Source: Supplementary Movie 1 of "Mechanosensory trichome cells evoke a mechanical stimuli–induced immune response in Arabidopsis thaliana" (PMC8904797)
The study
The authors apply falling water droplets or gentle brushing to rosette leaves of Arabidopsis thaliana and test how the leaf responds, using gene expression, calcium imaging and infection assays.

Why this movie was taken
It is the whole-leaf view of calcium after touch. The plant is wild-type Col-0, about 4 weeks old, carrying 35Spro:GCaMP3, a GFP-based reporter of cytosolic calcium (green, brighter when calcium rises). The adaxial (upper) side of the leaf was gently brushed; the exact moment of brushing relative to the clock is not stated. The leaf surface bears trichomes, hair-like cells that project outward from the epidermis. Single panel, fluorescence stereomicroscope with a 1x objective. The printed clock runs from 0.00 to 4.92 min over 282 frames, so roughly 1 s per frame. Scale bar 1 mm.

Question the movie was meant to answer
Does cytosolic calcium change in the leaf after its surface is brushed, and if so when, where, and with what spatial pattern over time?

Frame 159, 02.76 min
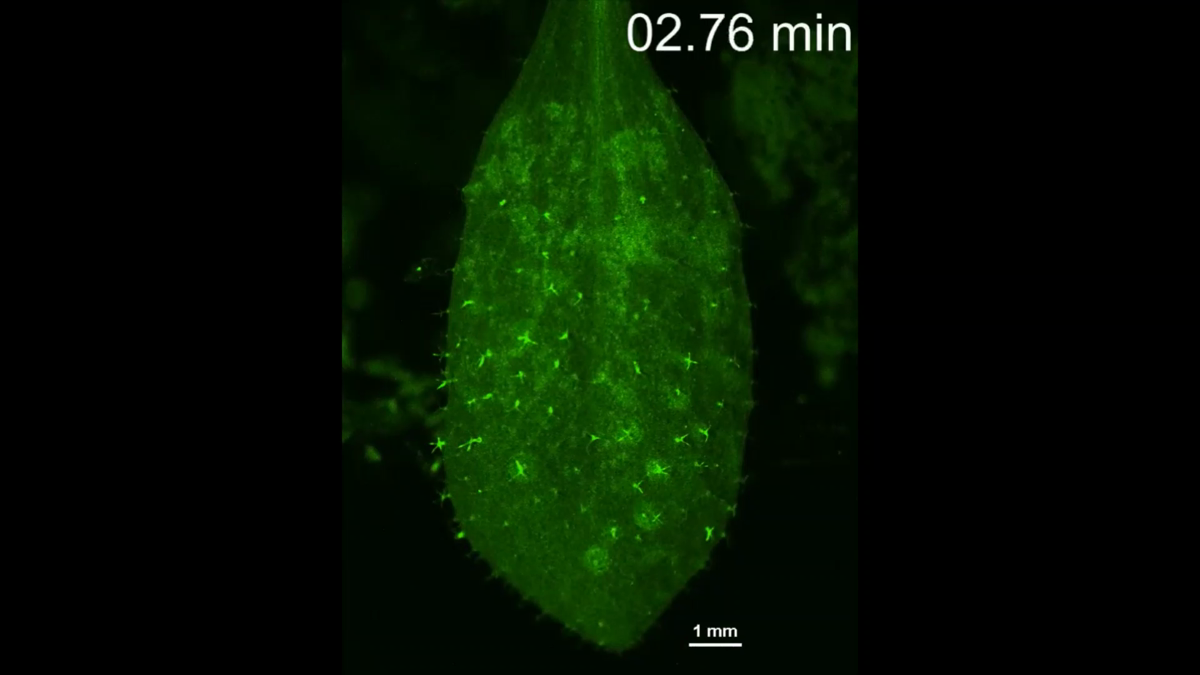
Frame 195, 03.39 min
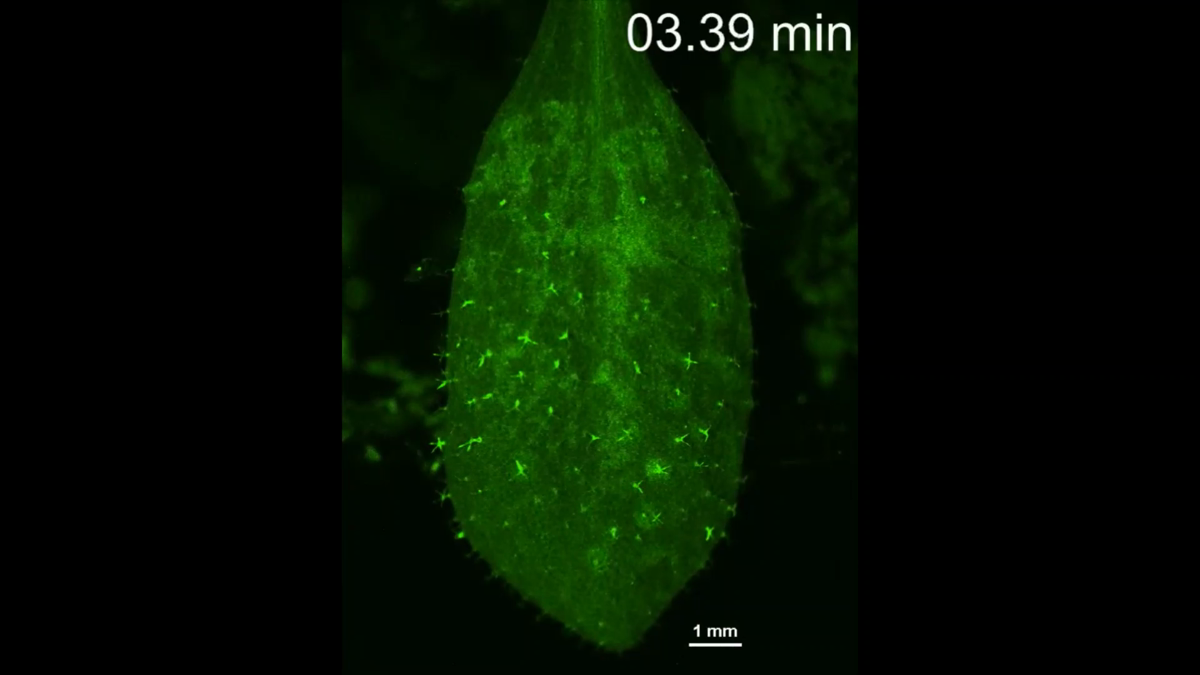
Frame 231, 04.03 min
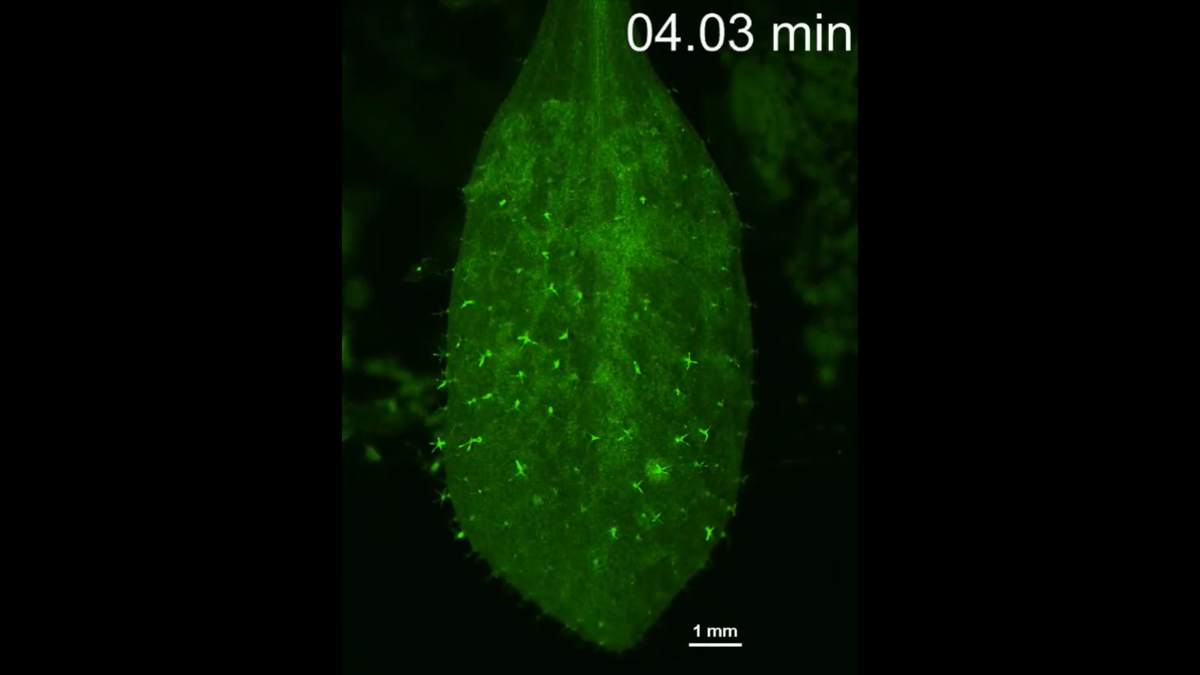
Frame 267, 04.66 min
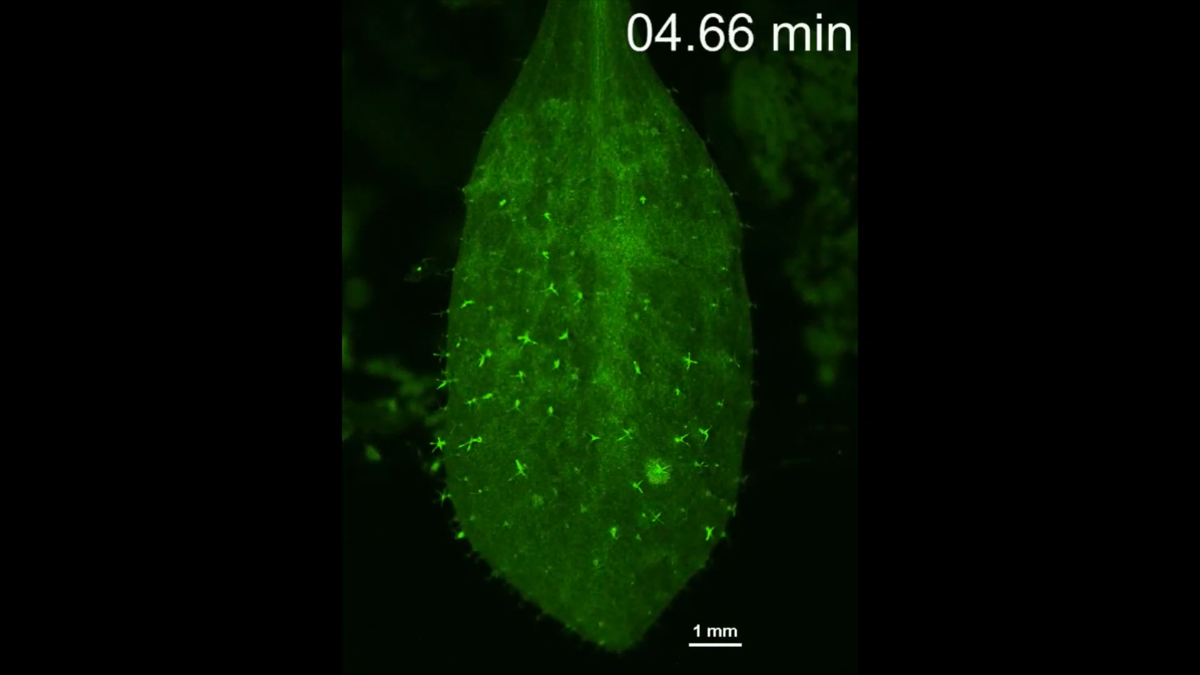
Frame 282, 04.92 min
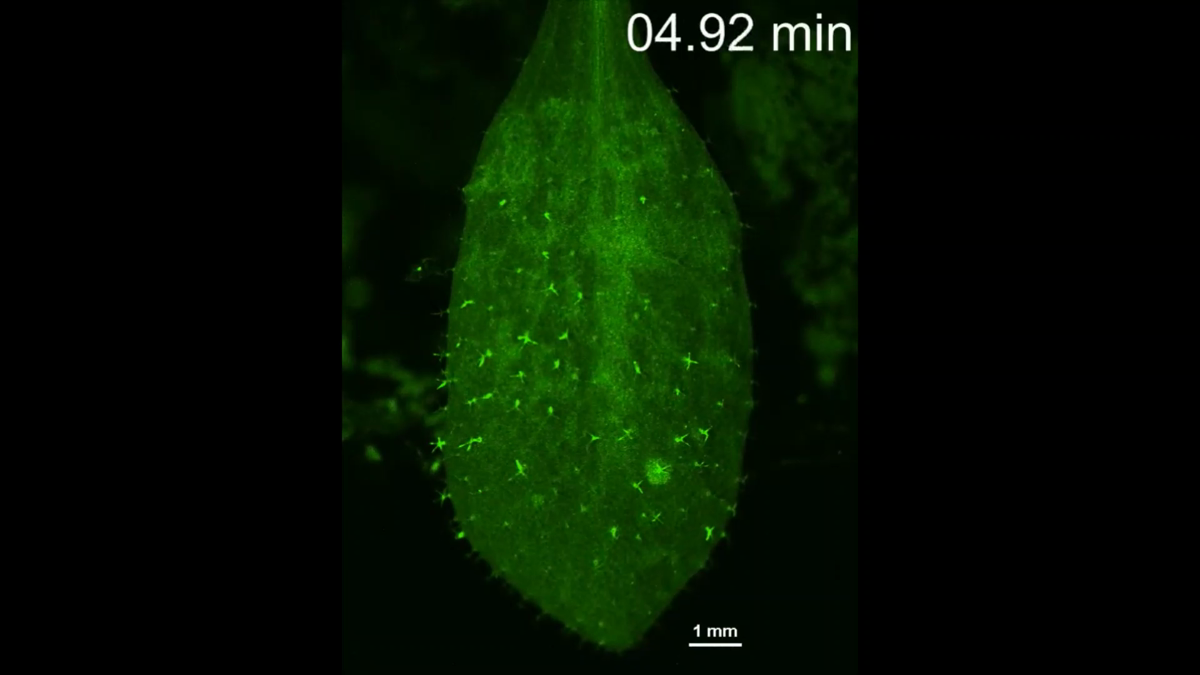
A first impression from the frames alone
One trichome disc never clears, then brightens again minutes after touch. Seen: this disc weakens with the others but keeps a compact bright core. From about frames 217-231 it brightens, fills in and widens slightly, then holds to frame 282, while all neighbouring discs go dark. The trichome does not visibly move during this. Comparing frame 29 with frame 33, it looks slightly shifted or reoriented by the brush, at the limit of what I can judge. Inference: a trichome held bent, or damaged at its base, could keep leaking a signal or keep loading its skirt cells and so drive a second cycle of calcium entry or release. The background describes one touch and does not predict a spontaneous second rise. It is a single case.

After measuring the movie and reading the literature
One brushed leaf hair shows two calcium rises
After a single brush stroke, 29 of 30 measured calcium patches faded, but one patch around a leaf hair never fully faded and, about three minutes after the touch, brightened again from the hair's base outward with no visible new contact.

The cause of this event cannot be tested with these movies: there is no viability marker, no calcium-insensitive reporter and no single-hair manipulation with long recording. What can be tested is whether the event is real, and it is.

Brushing this leaf once sets off calcium discs around dozens of trichomes. In 29 of 30 discs measured, signal peaks at around one minute and falls to a fifth of peak or less. One disc, distal and right of the midrib, never drops to half its peak and ends at 0.96 of it. After background subtraction it rises 26 grey levels following frame 151, against 1.1 ± 1.5 at 65 other detected spots. The surrounding ring and off-leaf area stay flat, and two neighbouring trichome cores change by no more than 6 levels. Drift and saturation are negligible.

The re-rise has a direction. The upper-left half of the disc hardly cleared; the lower half darkened and then refilled. In that lower half, half-rise times run from frame 226 beside the base to 255 about 280 µm away, or about 7-8 µm/s, starting roughly three minutes after the brush. Other sectors are less orderly, with one out-of-order value in the upper sector. The rise then plateaus to the end, so its decay is unknown. Whether it exceeds the first depends on the measure, so I do not claim that.

This disc also started last of the 30. That sits awkwardly with prompt injury, though failure to clear and base origin fit a strained or damaged base. The held-bent idea remains open: the hair seems to shift by about 6° after brushing and to recover by frame 105, but the fit varies by as much on a neighbour. No large movement accompanies the second rise. Intrinsic oscillation is nearly as likely; a weak second focus also re-rises late.

None of the four other movies repeats it, though few trichomes there are comparable. Late local glow also appears on a midrib in Movie 4 and at a touched spot in the hairless gl1 leaf in Movie 5, so late signals are not special to trichomes.

The paper does not report it: Fig 4d shows this leaf only to 2.5 min, and Fig 4f shows no second wave. The nearest paper opened, PMC10511701, describes touch responses at trichomes and cites oscillations there; PMC9586480 gives similar wave speeds. The original oscillation report was not available to read. What is left as new is one instance of a late, spreading second rise: a lead for single-trichome experiments.

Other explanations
1. Intrinsic trichome/skirt-cell calcium oscillation without damage (about 0.35). For: oscillations after touch are cited as known; a second weak focus without an obvious trichome at y498 x537 also re-rises from about f215 (r 3-6 px: 91, 81.5, 99 at f110, f160, f279). Against: 29 of 30 discs do not re-fire; the target plateaus to the end instead of cycling.
2. Unseen later mechanical event, such as slow recoil or a moving fibre or droplet (about 0.1). For: delayed first wave, possible slow pose recovery. Against: no abrupt movement at f205-231, sub-pixel movement not resolved.
3. Leaf-wide second phase (about 0.05). For: Fig 5b second hump; basal zones re-rise in this movie. Against: the ring around the target is flat and the late change map peaks at the target (64.7, next 27).
4. Exposure, focus, drift, bleaching or compression (below 0.03): flat controls.
5. pH effect on GCaMP3 or autofluorescence of dying cells (about 0.07): not tested.

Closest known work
Nearest opened: PMC10511701 (trichome section read). Same: touching a trichome raises calcium in stalk, base and surrounding epidermis, and oscillations there are cited as known. Differs: no second outward rise after decay is described. Left as new: one instance where a late second rise spreads through the surrounding disc.
PMC9586480 (opened by keyword): radial wound and touch waves at 7.5 and 11.8 µm/s initially, similar to the 7-8 µm/s here; no re-firing in the passages read.
PMC12187931 (opened by keyword): root laser-ablation waves; no late second wave in the passages read.
PMC8904797 (source, opened): one wave per trichome, 1.0 µm/s for a single flick.
PMC5614317 (abstract only): calcium at aphid feeding sites.
Not read: the source paper's reference 51 on skirt-cell oscillations (probably Zhou et al. 2017), which could already contain this; and a recalled touch/release two-wave paper, searched for and not found.

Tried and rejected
- Artefact checks: drift, saturation, compression, off-leaf, ring, neighbour cores: none explains the rise.
- Held bent: pose fit cannot decide; its scatter on a neighbour (-3 to -12 degrees) is as large as the effect. My earlier statement that held-bent is disfavoured was too strong.
- "Second wave larger than the first": dropped (raw ring 0.96 of first peak; only 4 of 8 sectors).
- Leaf-wide second phase: late change map median 0.9, SD 5.0, against 64.7 at the target.
- Repeats: Movie 2 late rises are mostly the slow outer ring; Movie 3 trichome base goes 182, 56, then 97 gradually with no wave; Movie 4 midrib spot (y286 x208) rises late from about 114 to 232, but its early peak is brush glow and no trichome disc precedes it; Movie 5 spot goes 44 to 71 without spreading, showing that late local glow also occurs without trichomes.
- Early re-rises near the leaf base in Movie 1 are a broad zone after brush-spot signals, not discs.
- A script error in a check was fixed and rerun as a check.

